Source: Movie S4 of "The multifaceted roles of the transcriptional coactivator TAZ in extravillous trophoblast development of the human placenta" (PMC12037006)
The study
The authors reduce or block TAZ, a coactivator of HIPPO signalling, in several human trophoblast models (primary cells, stem cells, organoids, choriocarcinoma cells and villous explants) and test what it does in extravillous trophoblasts (EVTs), the invasive cell type of the placenta.

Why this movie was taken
It follows living EVTs after TAZ silencing. The cells are primary EVTs from first-trimester placenta, purified by the surface marker HLA-G, plated on fibronectin and transfected with GFP plasmids and TAZ siRNAs. A companion movie shows the same kind of cells with non-targeting control siRNAs. Green is GFP, which marks transfected cells; the grey image is transmitted light and also shows cells without evident GFP. Single panel, with a fixed yellow ellipse drawn on the frames; the caption does not explain it. Imaging began one day after seeding and transfection, on a Lionheart FX automated microscope. The printed clock (read as hours:minutes) runs from 0:00 to 44:15. Scale bar 100 µm.

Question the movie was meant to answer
How do GFP-labelled EVTs behave over about two days when TAZ is silenced, in shape, movement and interaction with neighbouring cells?

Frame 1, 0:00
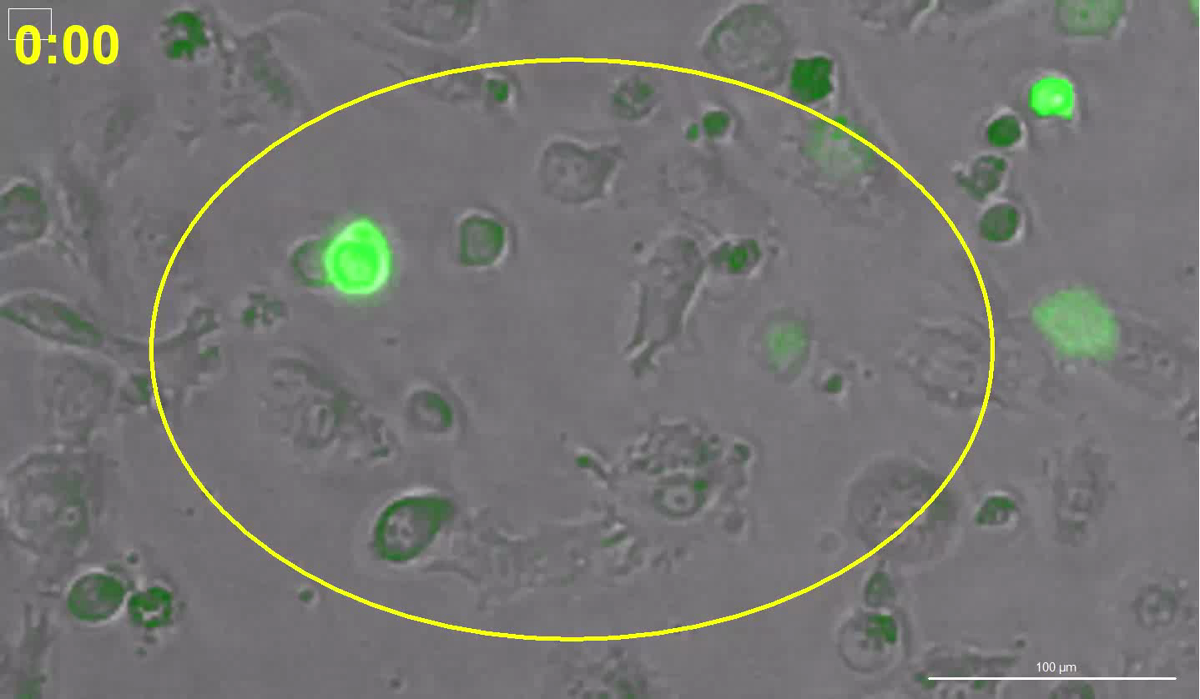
Extravillous trophoblasts are the placental cells that leave the villi and invade the uterine wall, where they anchor the placenta and help remodel maternal arteries. To migrate, an EVT grips matrix such as fibronectin through integrins, pushes out an actin-driven lamella and retracts its rear. TAZ shuttles between cytoplasm and nucleus, where it partners TEAD factors; in other cells this drives adhesion, cytoskeletal and survival genes. The experiment asks what EVTs do when siRNA depletes TAZ. GFP reports plasmid uptake, so it suggests but does not prove that a given cell is silenced.

A day after seeding, the culture is sparse and mixed. Some EVTs have attached and spread into thin, flat sheets, and one in the central area is elongated with a narrow tail, a polarised shape that suggests migration. Others remain rounded. These include the bright GFP cell inside the ellipse, about 25–30 µm across, which touches a dim neighbour, and an equally bright but smaller one, about 20 µm, close to dark round bodies outside the ellipse. A dimmer GFP-positive cell outside the ellipse looks flatter. Small, lumpy bodies are probably dying cells or fragments, and their weak signal may be autofluorescence rather than GFP. Rounding could reflect poor adhesion, transfection stress, early death or TAZ loss, which one frame cannot separate, and movement cannot yet be judged.

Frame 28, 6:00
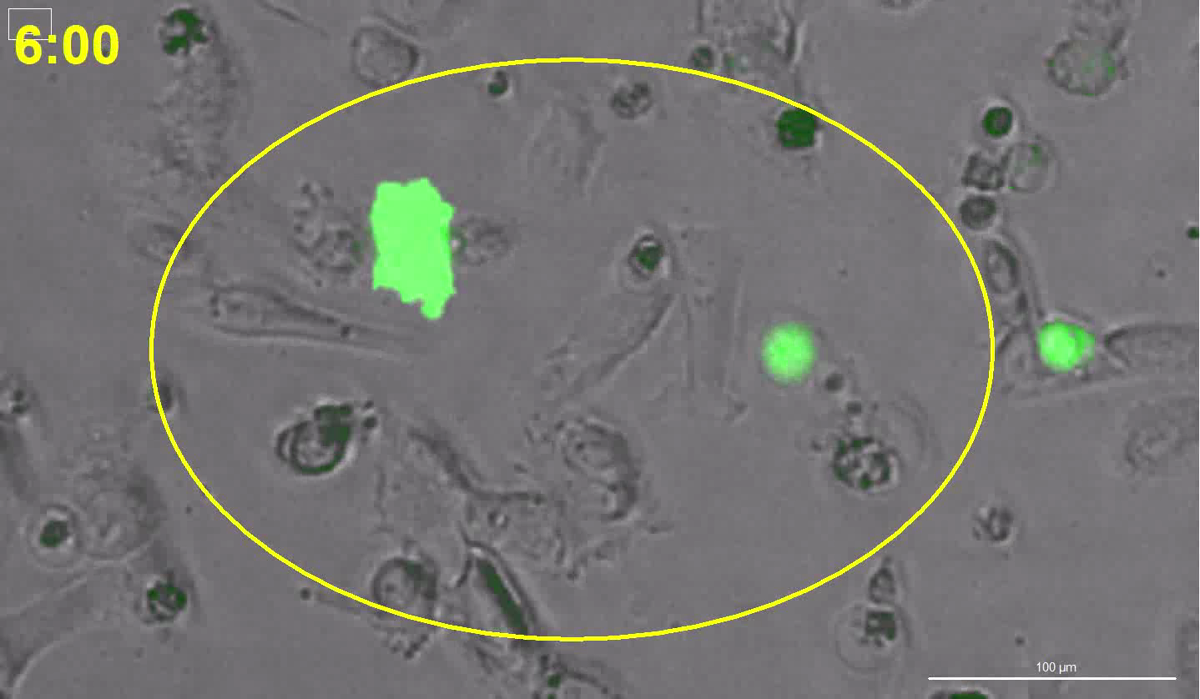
The GFP-positive EVTs take opposite paths: one spreads while another dies. The bright EVT inside the ellipse, from here the brightest, becomes two-lobed by 0:45, pushes out pointed protrusions by 1:30 and is a flat, ragged-edged sheet about 35 by 55 µm by 6:00. Its earlier rounding was therefore not lasting adhesion failure. Actin-driven protrusion and new integrin contacts probably drive this, yet the cell shifts only about 20–25 µm and stays beside a dim neighbour.

The small, bright, round cell outside the ellipse never spreads. It drifts against dark rounded bodies, blebs at 3:00, rounds again, and between 5:15 and 6:00 loses over 90% of its GFP, leaving a pale outline. Such sudden loss of a soluble protein fits membrane rupture, perhaps secondary necrosis after apoptotic blebbing (known from other cells, PMC5752838). Transfection stress or TAZ loss could be the cause.

The GFP-positive cell right of the ellipse is flat until 3:00 and compact by 3:45, suggesting that it lost grip or contracted; its brightening may partly reflect thickness. A third GFP-positive cell stays round but brightens, so GFP is probably accumulating.

Cells without evident GFP move more. One repeatedly extends a long process from the left before its body enters the ellipse. Another travels inward with dark debris, perhaps engulfed, then rounds up. Silencing in individual cells remains unverified, so TAZ loss cannot yet explain these differences.

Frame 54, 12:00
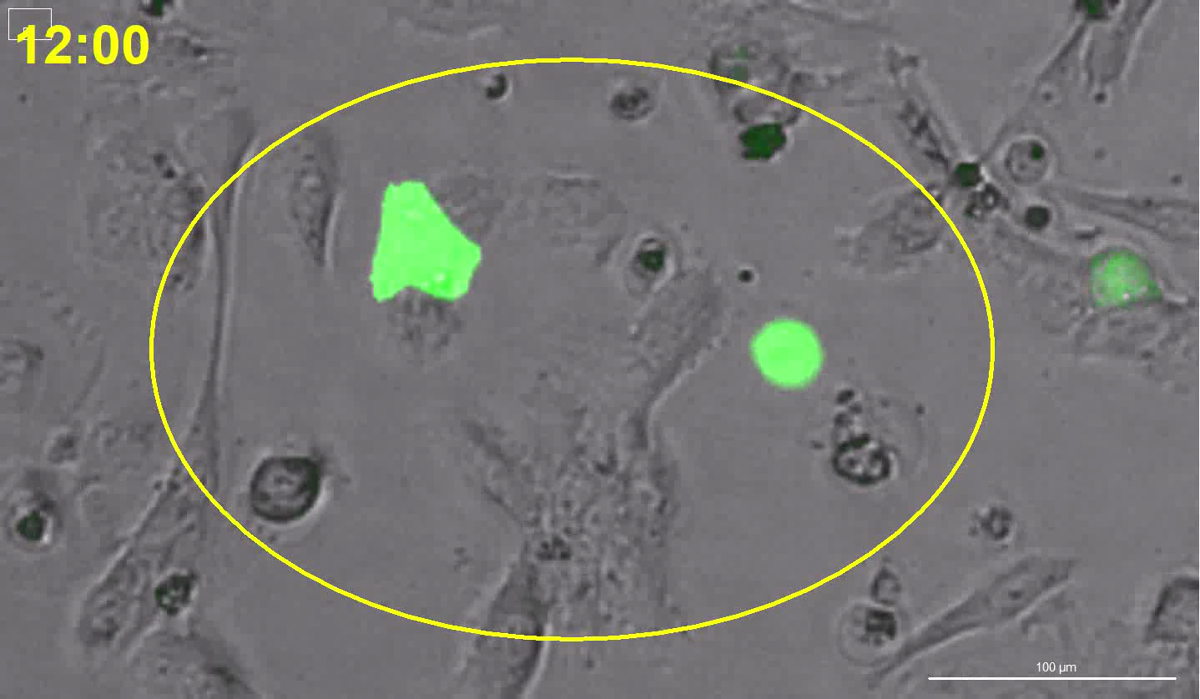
The brightest GFP-positive EVT is adherent and active but is not travelling. It reworks its edge from ragged to tapered by 10:30 and broad-based by 12:00, while its centre ends within about 10 µm of its 6:00 position. Protrusion and retraction are probably balanced around it, without a lasting front and rear. Neighbours keep touching it: a cell without evident GFP reaches its lower tip by a long process from 9:00 to 10:30, and at 12:00 a granular cell sits against its indented lower edge.

The right-hand GFP-positive EVT re-spreads by 6:45, then shifts roughly 35 µm, so its earlier compaction was reversible. Its dimming fits a thinner cell, though GFP loss is possible. The third GFP-positive cell brightens without spreading or moving; its apparent enlargement may be partly signal saturation.

Surrounding cells without evident GFP extend and retract processes, one exceeding 100 µm, and several gather in an overlapping lower group. The contrast suggests less travel in two GFP-positive cells, but attributing it to TAZ loss needs the control.

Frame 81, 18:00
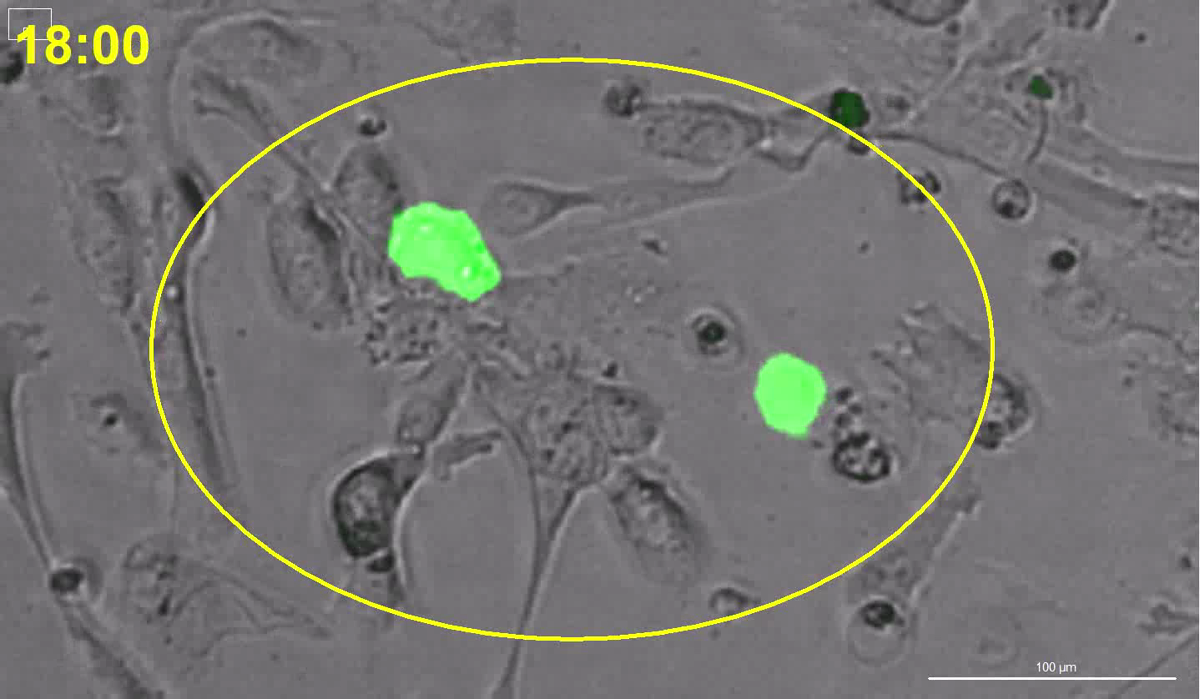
The brightest GFP-positive EVT stays attached but draws in its spread area while its neighbours crowd it. Its broad base narrows to a pointed tip by 15:45, then retracts into a compact, scalloped body about 50 by 30 µm by 18:00, with its centre displaced only about 10 µm. The tip may have been a short-lived attempt at polarising; contraction, weaker adhesion or contact inhibition could explain the retraction.

The third GFP-positive EVT now revises its earlier immobile picture: it becomes teardrop-shaped at 13:30, then angular, and shifts about 17 µm. It has probably gained some grip on fibronectin, but remains barely spread. The right-hand GFP-positive cell dims and drifts toward the field edge, and is no longer detectable by 16:30, so its fate is unknown.

A neighbour without evident GFP moves roughly 100 µm between 14:15 and 18:00, fanning out a wide lamella, then trailing spiky retraction fibres, to settle beside the brightest cell. Motility therefore remains possible in this culture, though TAZ levels in either cell are unknown.

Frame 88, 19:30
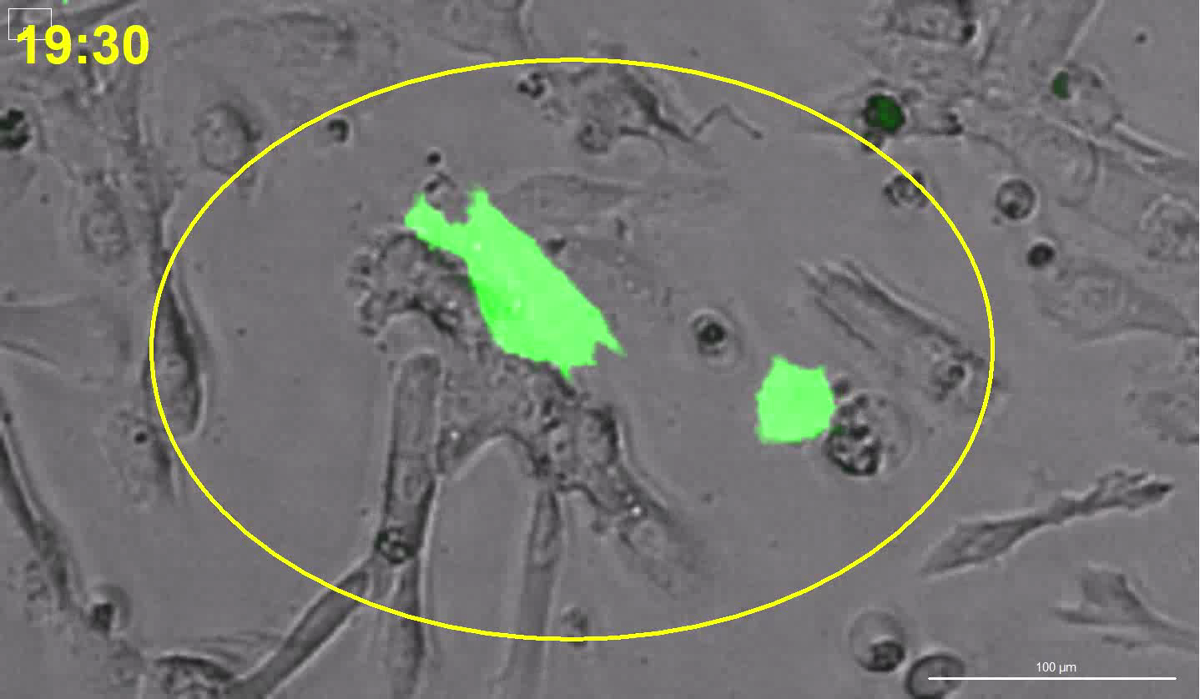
The brightest GFP-positive EVT abruptly re-spreads and makes its largest displacement so far, so its compaction at 18:00 was temporary. Its spread area doubles within 45 minutes, from roughly 1,200 to 2,400 µm², as its leading side pushes roughly 50 µm toward the lower group while its rear stays nearly in place. By 19:30 the front gains little more ground, and most of the cell body has shifted forward (centre about 35 µm), leaving a narrow, forked rear still attached. Such fast spreading probably combines actin-driven protrusion at one side with flattening of a previously thick cell; myosin contraction would then draw the body forward, with rear adhesions releasing slowly. The earlier picture of no lasting front and rear now needs qualifying, although rear detachment is incomplete.

A granular neighbour stays pressed along its flank, while cells behind it pull away; relief of crowding might have helped, but so might chance repolarisation. Below, neighbours without evident GFP rearrange into long, blunt columns. The third GFP-positive EVT becomes angular and touches a vacuolated neighbour, yet barely shifts. Motility therefore differs even between GFP-positive cells, with their TAZ levels unknown.

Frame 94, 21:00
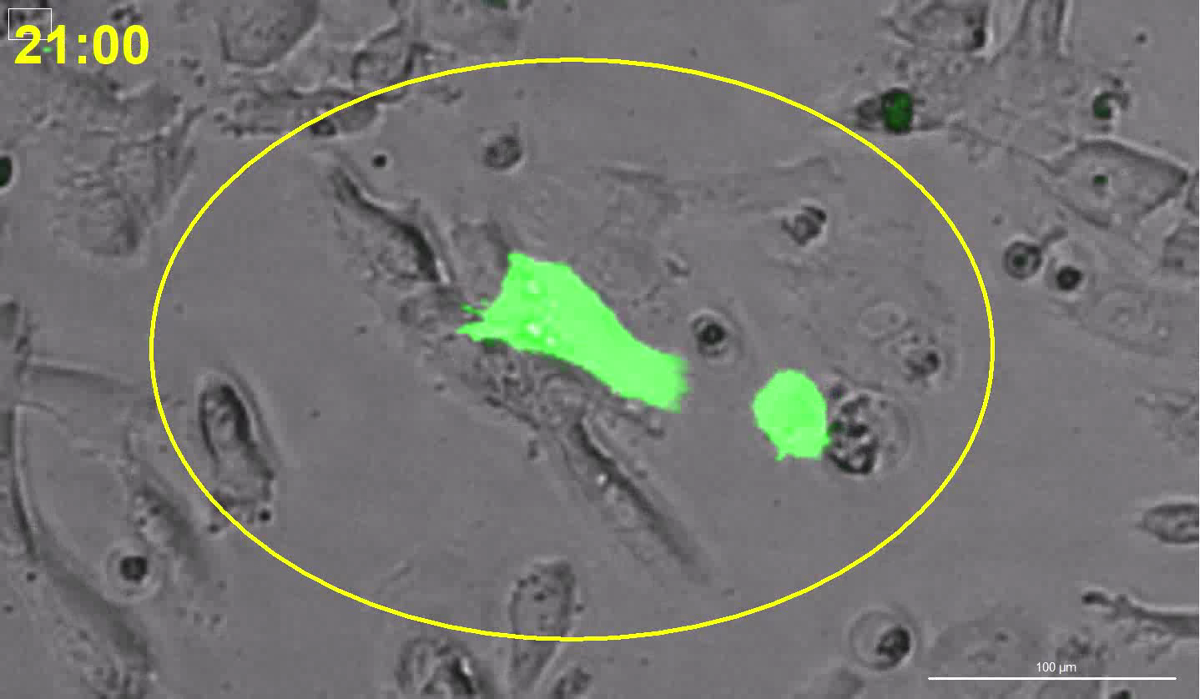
The brightest GFP-positive EVT now completes the migration cycle that had stalled at its rear. By 20:15 the forked rear has narrowed to a single thin tail, with front and rear ends nearly where they were. By 21:00 that tail is gone, leaving a blunt rear with short, fibre-like strands, while the front has advanced about 25 µm as a broad lamella. Rear integrin adhesions probably yielded to myosin tension, although the 45-minute sampling hides whether release or the new advance came first. Keeping the same heading since 18:00 means it has sustained front-rear polarity for about three hours, so GFP-positive EVTs are not uniformly static here.

The lower columns break up, and granular and elongated neighbours without evident GFP line up along its flank and axis; this could be contact guidance or chance. The third GFP-positive EVT extends a brief spike, then rounds again beside its vacuolated neighbour, suggesting weak grip. The gap between the two GFP-positive cells has roughly halved, to about 27 µm.

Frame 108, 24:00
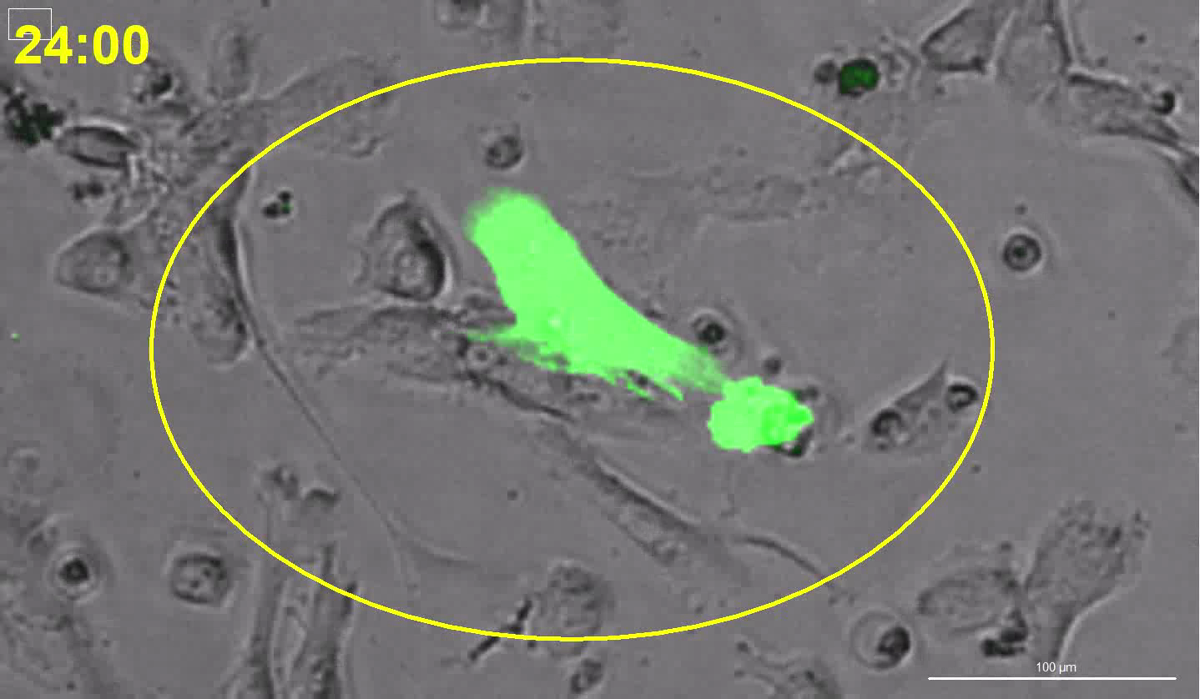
The brightest GFP-positive EVT gives up its single-front migration and stretches at both ends. Its leading tip withdraws slightly by 21:45, then re-extends while its former rear, blunt at 21:00, pushes out a broad lamella with a thin, fading edge. By 24:00 it has lengthened from about 90 to 120 µm with little forward movement of its centre, so the heading held since 18:00 did not last. Two competing actin-driven fronts would explain this tug-of-war. Its lower edge frays into strands along the granular neighbour, probably where adhesions resist retraction.

The third GFP-positive EVT shifts about 13 µm toward it while staying compact and scalloped, and the two now meet or overlap at their edges. Both contribute to closing the gap, but attraction, chance and pushing by the vacuolated neighbour cannot be separated.

To the left, a cell without evident GFP appears to move away, trailing a thin process over 100 µm long, so slow rear release is not unique to GFP-positive cells.

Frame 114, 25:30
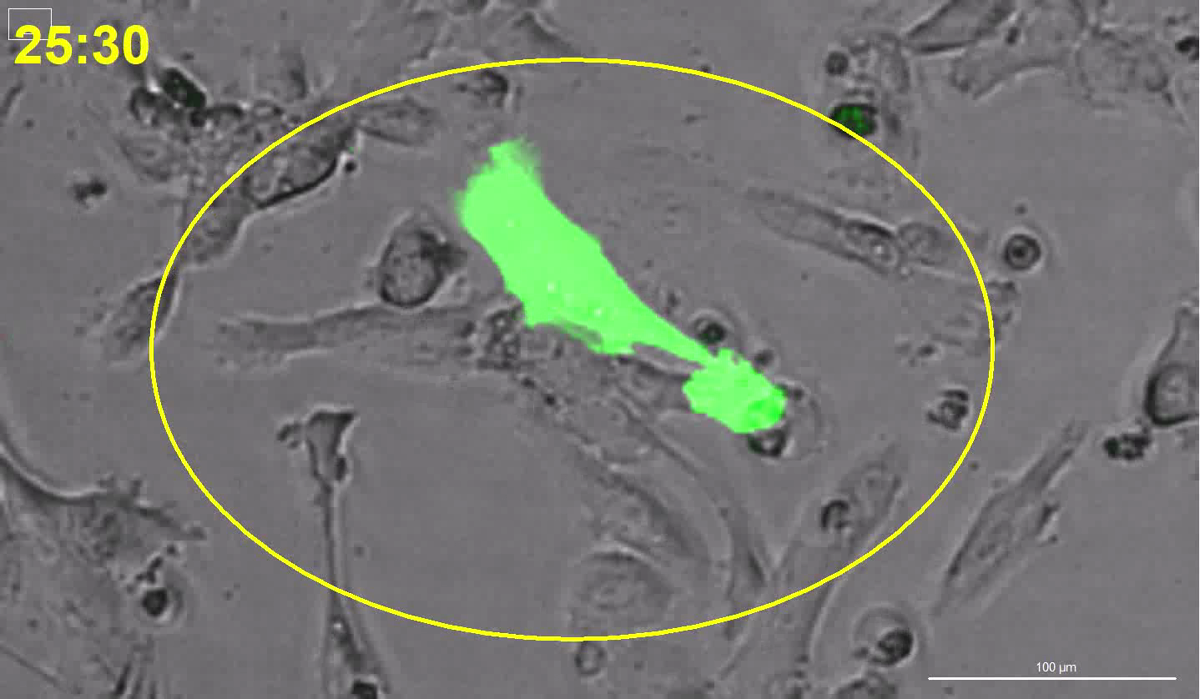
The brightest GFP-positive EVT appears to settle its tug-of-war in favour of its former rear, so its polarity is reversing. The lamella at that end stays broad and thin-edged and gains roughly 20 µm, while the opposite end, which had led since 18:00, narrows by 24:45 into a slender tail. The strands along the granular neighbour are mostly drawn in by 25:30, and the cell centre shifts about 15 µm back. The winning front probably concentrates actin assembly while myosin contraction and adhesion release collapse the other.

The third GFP-positive EVT stays compact yet moves about 14 µm in the same direction, its edge meeting or overlapping the tail. The tail may be towing it, adding a possibility to those considered at 24:00, but its own crawling or a push from the vacuolated neighbour, which stays with it, remain possible; saturation hides the junction.

The granular neighbour without evident GFP extends its far end about 30 µm, so stretching is not confined to transfected cells.

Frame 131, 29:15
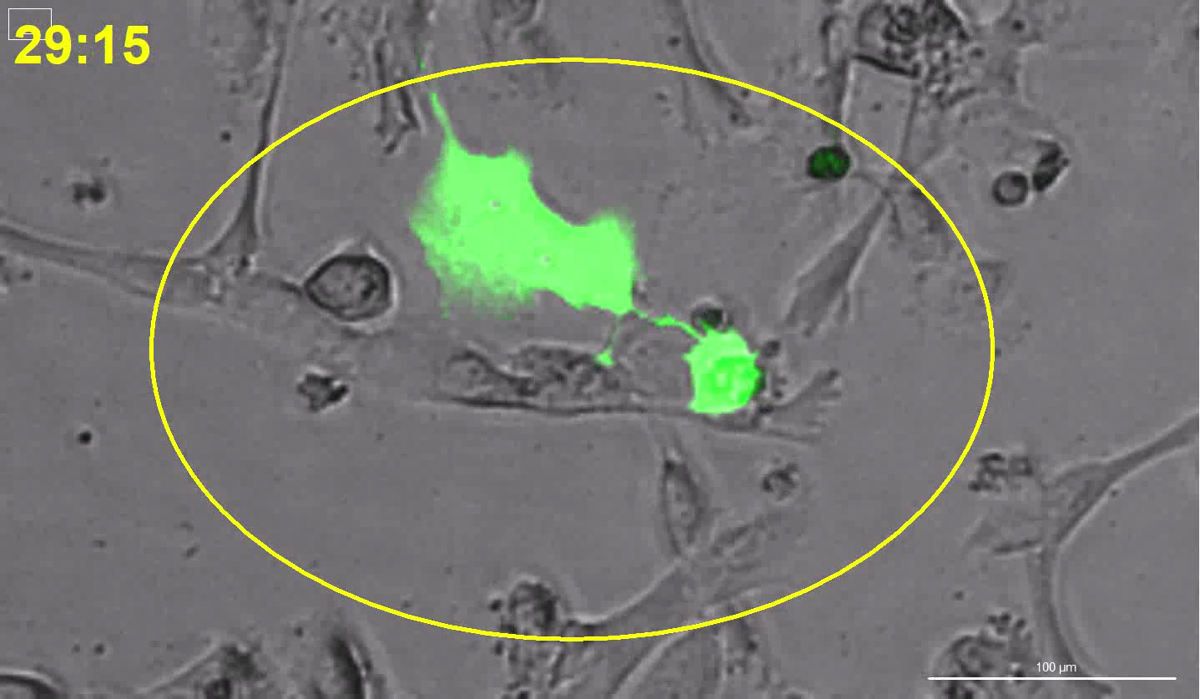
The brightest GFP-positive EVT abandons the front it had just re-established, so the reversal noted at 25:30 was brief. That end gains a little ground, sharpens to a point by 27:45 near cells above it, and is a thin strand by 29:15. From 28:30 a broad, fading lamella spreads from its flank facing the granular neighbour, while its opposite end swells into a blunt lobe. Actin assembly has probably shifted to these sides as myosin contraction draws in the old tip, perhaps after contact with cells above. Its net shift is only about 15 µm.

Its tail becomes a kinked thread still reaching the third GFP-positive EVT, and a second strand ends in a small knob at the granular neighbour. Both are probably retraction fibres, though a cytoplasmic bridge is not excluded. The third EVT compacts and shifts only about 10 µm, so any towing is weak.

The lower cells without evident GFP rearrange into a straight-edged, fray-tipped band passing along this EVT, so they remain more mobile.

